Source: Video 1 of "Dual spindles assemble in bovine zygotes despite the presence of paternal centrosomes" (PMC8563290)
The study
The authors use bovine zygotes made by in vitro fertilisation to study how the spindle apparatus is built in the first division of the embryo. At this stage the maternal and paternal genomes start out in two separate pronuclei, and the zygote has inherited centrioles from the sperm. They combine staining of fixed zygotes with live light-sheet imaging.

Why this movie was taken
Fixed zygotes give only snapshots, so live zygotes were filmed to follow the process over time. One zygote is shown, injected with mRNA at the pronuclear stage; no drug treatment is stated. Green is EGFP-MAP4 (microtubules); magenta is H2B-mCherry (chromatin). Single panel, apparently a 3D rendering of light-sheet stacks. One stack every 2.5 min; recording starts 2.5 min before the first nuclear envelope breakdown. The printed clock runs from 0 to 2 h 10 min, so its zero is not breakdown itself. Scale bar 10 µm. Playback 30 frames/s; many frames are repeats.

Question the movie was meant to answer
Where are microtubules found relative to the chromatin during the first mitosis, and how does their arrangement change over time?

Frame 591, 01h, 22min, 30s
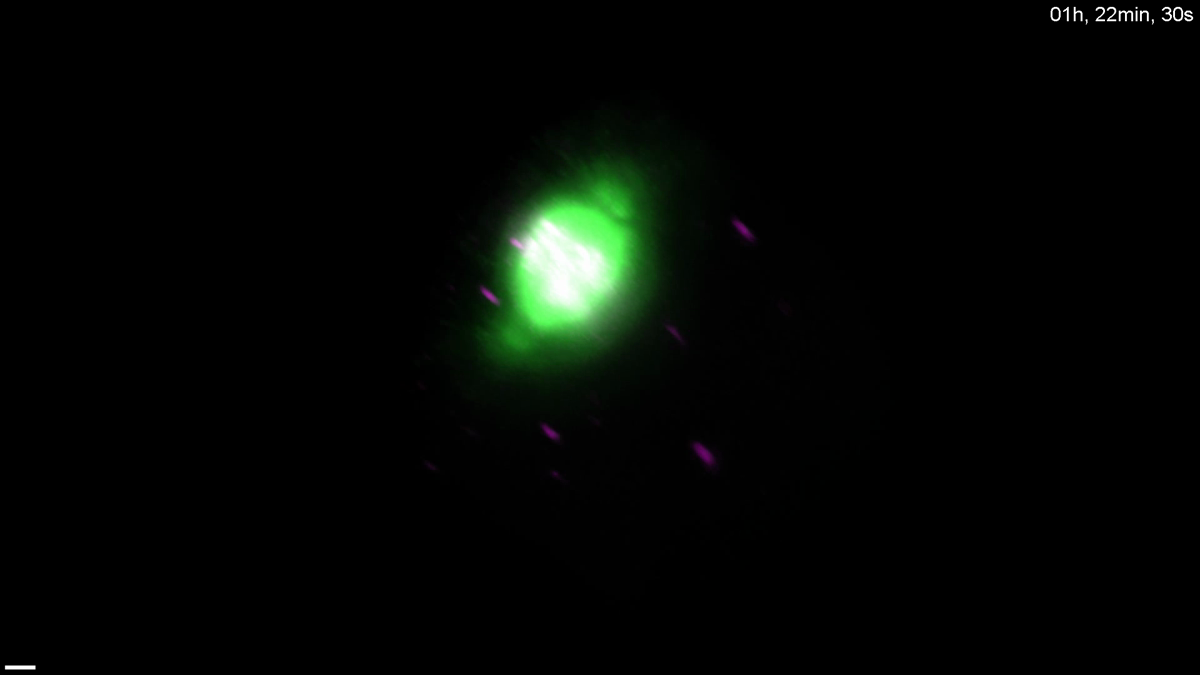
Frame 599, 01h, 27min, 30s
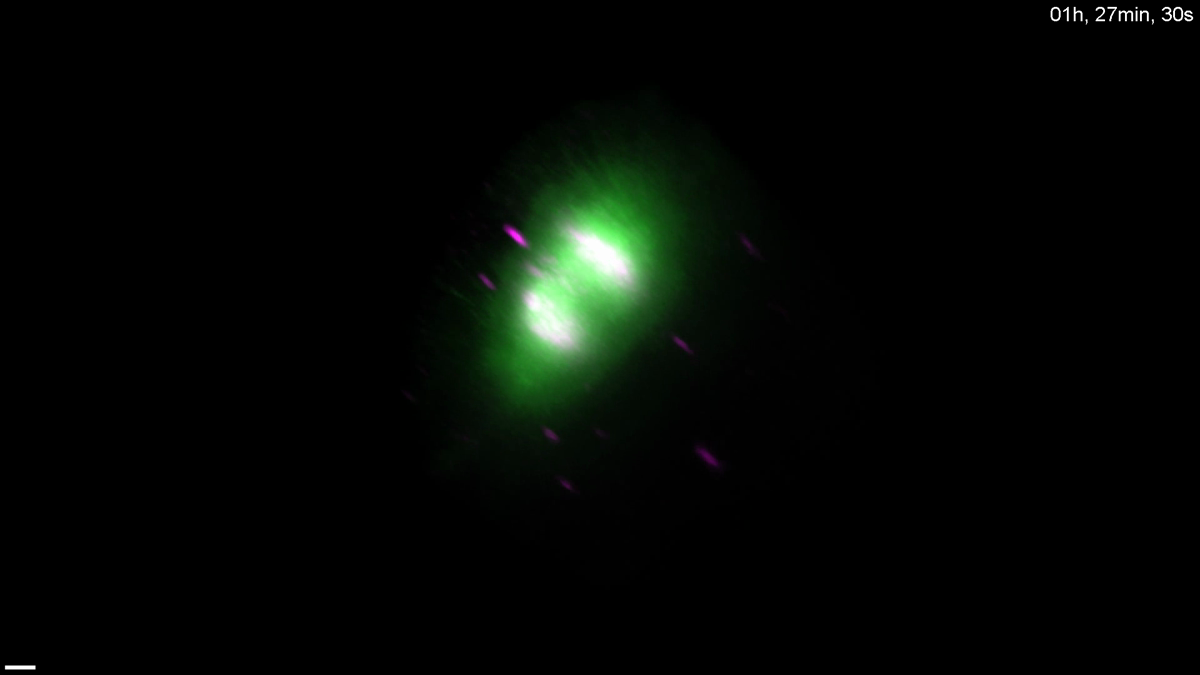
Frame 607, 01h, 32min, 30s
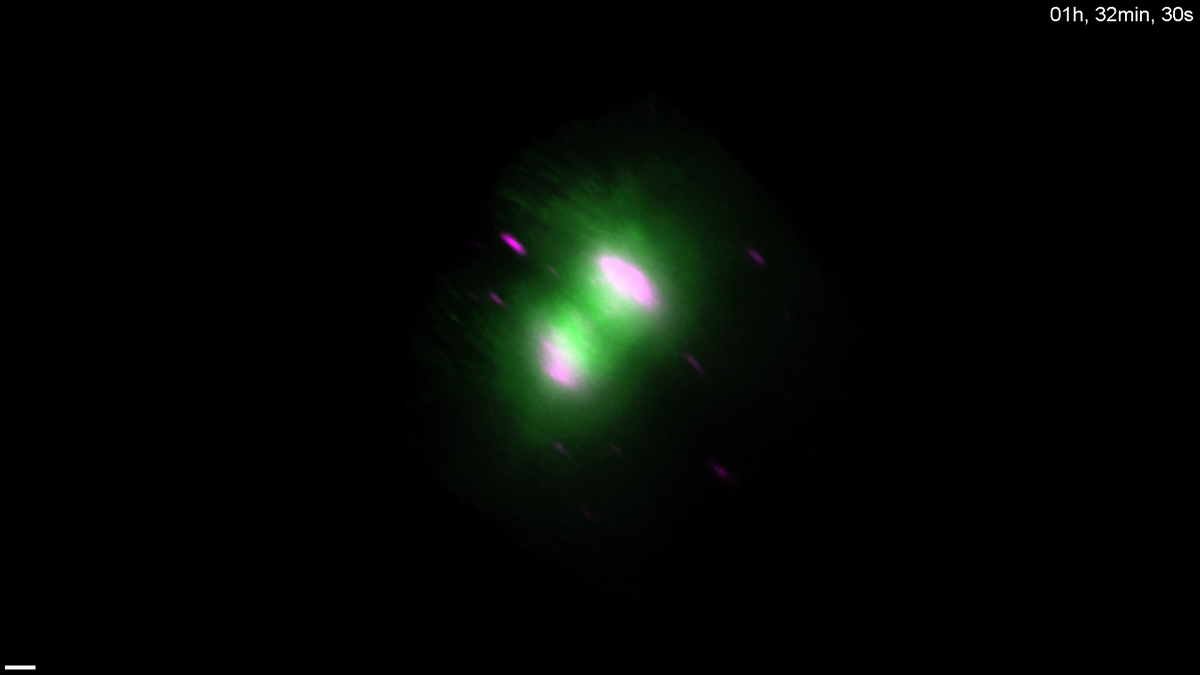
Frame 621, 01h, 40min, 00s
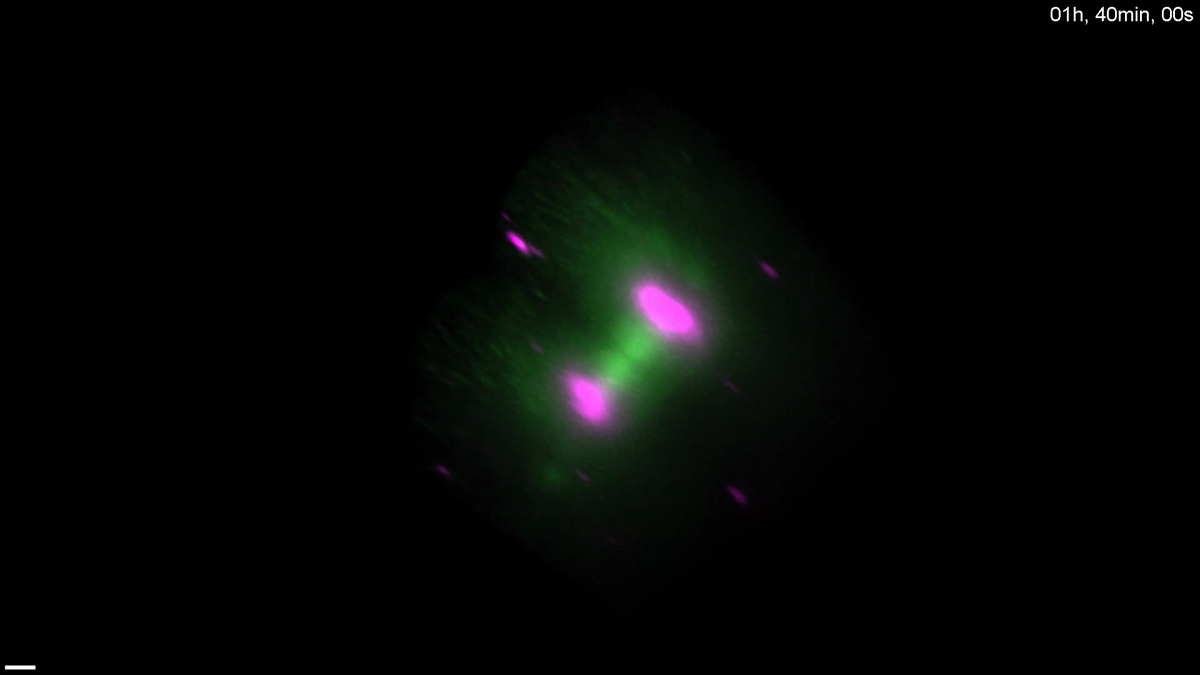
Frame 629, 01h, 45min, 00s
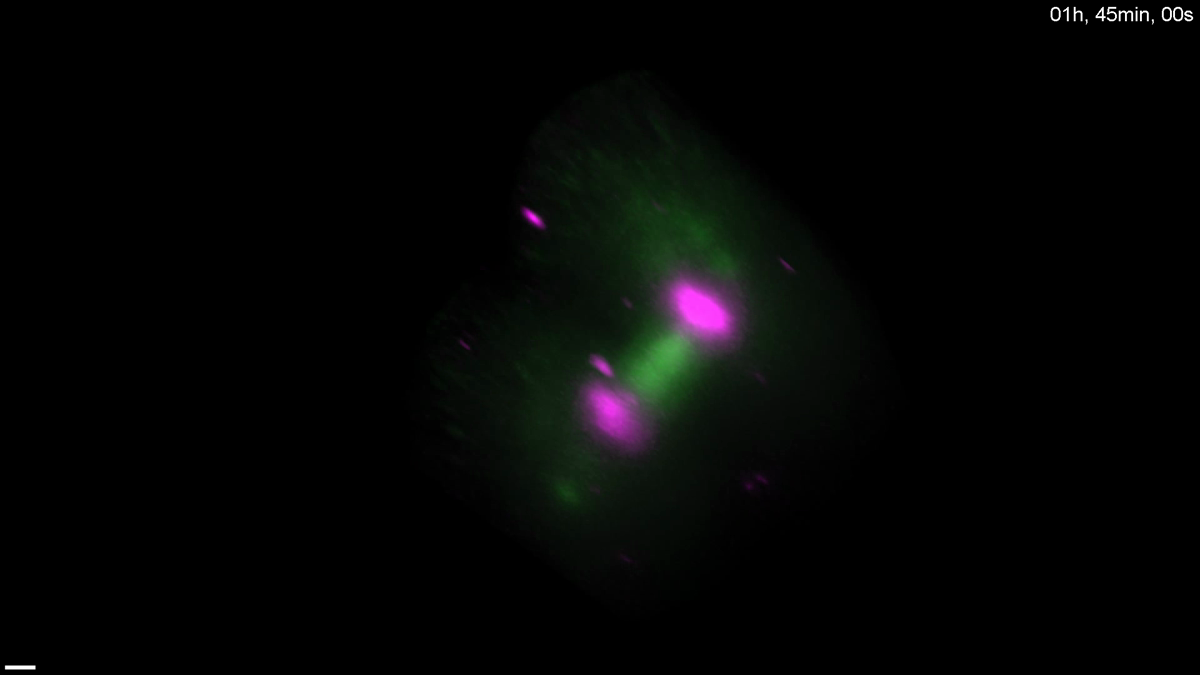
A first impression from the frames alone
The dividing apparatus moves sideways by tens of micrometres through anaphase and telophase. Seen: the midpoint between the two H2B sets shifts steadily away from the flank that later notches. I estimate roughly 50 µm in projection from 1 h 22.5 to 1 h 50 min, reading coarsely from the contact sheets against the scale bar; it then nearly stops. The visible zygote outline and the H2B specks beside the notch move much less, so a pan of the view does not explain it. Some specks on the opposite side drift the same way over a shorter distance, hinting at cytoplasmic flow. Movement is already visible at 1 h 27.5 min, before the flank dent is clear. My notes measured only separation and missed this. Known: in other large embryos, asters can centre by dynein pulling on cytoplasm. Inference: the metaphase spindle is off-centre, and asters that expand at anaphase pull the whole apparatus inward; the ingressing furrow may push it later. Correcting spindle position after chromosome separation, rather than at metaphase, would be an unusual division of labour.

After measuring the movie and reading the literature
Dividing cow-egg chromosomes cross the cell sideways
In one of three filmed fertilised cow eggs, the two separating chromosome sets and the bundle between them also travelled sideways by about 35–55 µm, away from the side where the cell began to pinch, and nearby cytoplasm drifted the same way.

A large egg must place its division apparatus well if it is to cut itself evenly. In mouse zygotes this is settled early: the plate is centred and then stays still until anaphase. One bovine zygote here behaves differently, and one is all we have: 1 of 3 zygotes filmed. The cause is untested, because there is no perturbation and no raw 3D stack.

What is seen is solid. From 82.5 to 110 min the midpoint of the chromosome sets moves 166 pixels, nominally 55 µm, almost entirely across the division axis. It then halts while the sets keep separating. The left outline and a cortical speck by the notch do not follow, so a pan or drift of the whole zygote is unlikely. The size is less sure: motion runs parallel to the specks' blur, presumably the optical axis, and the outline looks larger than the stated ~120 µm. I claim 35–55 µm.

Cytoplasm goes too. Four of four specks ahead or beside move the same way, by about half to two thirds as much; a trailing one starts later and catches up.

The order of events is the interesting part. The first five-minute step, before a clear dent, is +20 pixels, against at most +10 in metaphase; the first ten-minute step is +57 against at most +12. The apparatus then outruns the visible notch. That speaks against a furrow tip simply pushing it throughout. Yet a projection hides a deep furrow, and the plate had crept inward slowly since 67.5 min, so onset is not sharp. I favour movement coupled to one-sided cleavage over most of the path, perhaps begun by asters or bulk flow. Dynein-driven centring remains a serious rival; the apparent overshoot of the centre argues against it only weakly, since the far side is clipped.

Other movies do not establish a rule. V2 lengthened almost fivefold with no more than 6 µm of sideways shift. An abnormal zygote's spindle in V4 shifted 20 µm, without a cell outline to measure against.

The source paper's live figures crop around the chromosomes or stop before anaphase, and the passages read do not mention the movement. The nearest precedent is rhesus IVF zygotes: eccentric spindles, furrows starting at the near cortex, and a midbody anchored to the furrow as it moves to the opposing cortex. Frog asters co-move with cytoplasm. This is a bovine case of a known kind; what remains new is one live track with co-drifting cytoplasm and an apparent head start. Full-surface stacks from many zygotes would decide.

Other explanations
1. Aster centring by dynein (reader's view), 30% as main cause. For: starts at anaphase as asters and MAP4 halo expand, before a clear notch, off-centre start, faster than the notch. Against: apparent overshoot of the visible centre (weak). Co-moving specks do not exclude it, since frog cytoplasm co-moves with asters. Dynein untested.
2. Actomyosin-driven bulk flow carrying the apparatus, 15%. For: all four specks ahead/beside move the same way. Against: they move less than the apparatus, as expected if it drags cytoplasm. Actin untested.
3. Zygote rotation or drift along the optical axis, 5%. For: motion parallel to speck blur, clipped far side. Against: notch-side cortex and outline still; no opposite-moving interior speck seen among those tracked to 100 min.
4. Rendering change: under 2%. View rotations occur earlier, at clock 15 and 20 min. Scale error affects size, not existence.

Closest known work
NEAREST, PMC6814755 (opened): rhesus IVF zygotes have eccentric spindles, anaphase microtubules reach the adjacent cortex and signal an asymmetric furrow (5/5), and 'midbody microtubules anchor the spindle apparatus to the invaginating furrow as it moves toward the opposing cortex'. Same: eccentric start, near-side furrow, apparatus and furrow toward the other side. Left as new: a live displacement track in a bovine zygote, co-drifting specks, and a start before a visible notch, all n=1.
PMC4725770 (opened): mouse plate is centred first, then held passively until anaphase; no later correction in passages read.
PMC7759381 (opened): frog post-anaphase asters co-move with organelles and actin, driven by dynein and actomyosin; sister asters move apart rather than both sideways.
PMC13640693 (preprint, opened): bulk actomyosin flows before cytokinesis, away from the midplane.
PMC11199590 (opened): human first mitosis; no lateral shift in passages read.
PMC6168559 (listing only): mouse oocyte spindle driven into the cortex after anaphase onset, the reverse direction.

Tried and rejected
Cross-correlating green cortical texture as a drift reference gave weak scores (0.08-0.69) and accumulated offsets of up to about 50 px, larger than outline and cortical-speck changes; rejected as unreliable, so the drift control rests on one speck and the outline. Automatic two-set midpoints sometimes picked a speck; replaced by larger-component centroids. The fixed-threshold furrow tip fails after about 105 min as furrow walls darken. Earlier statement that the lead barely beats jitter was replaced after the window test.

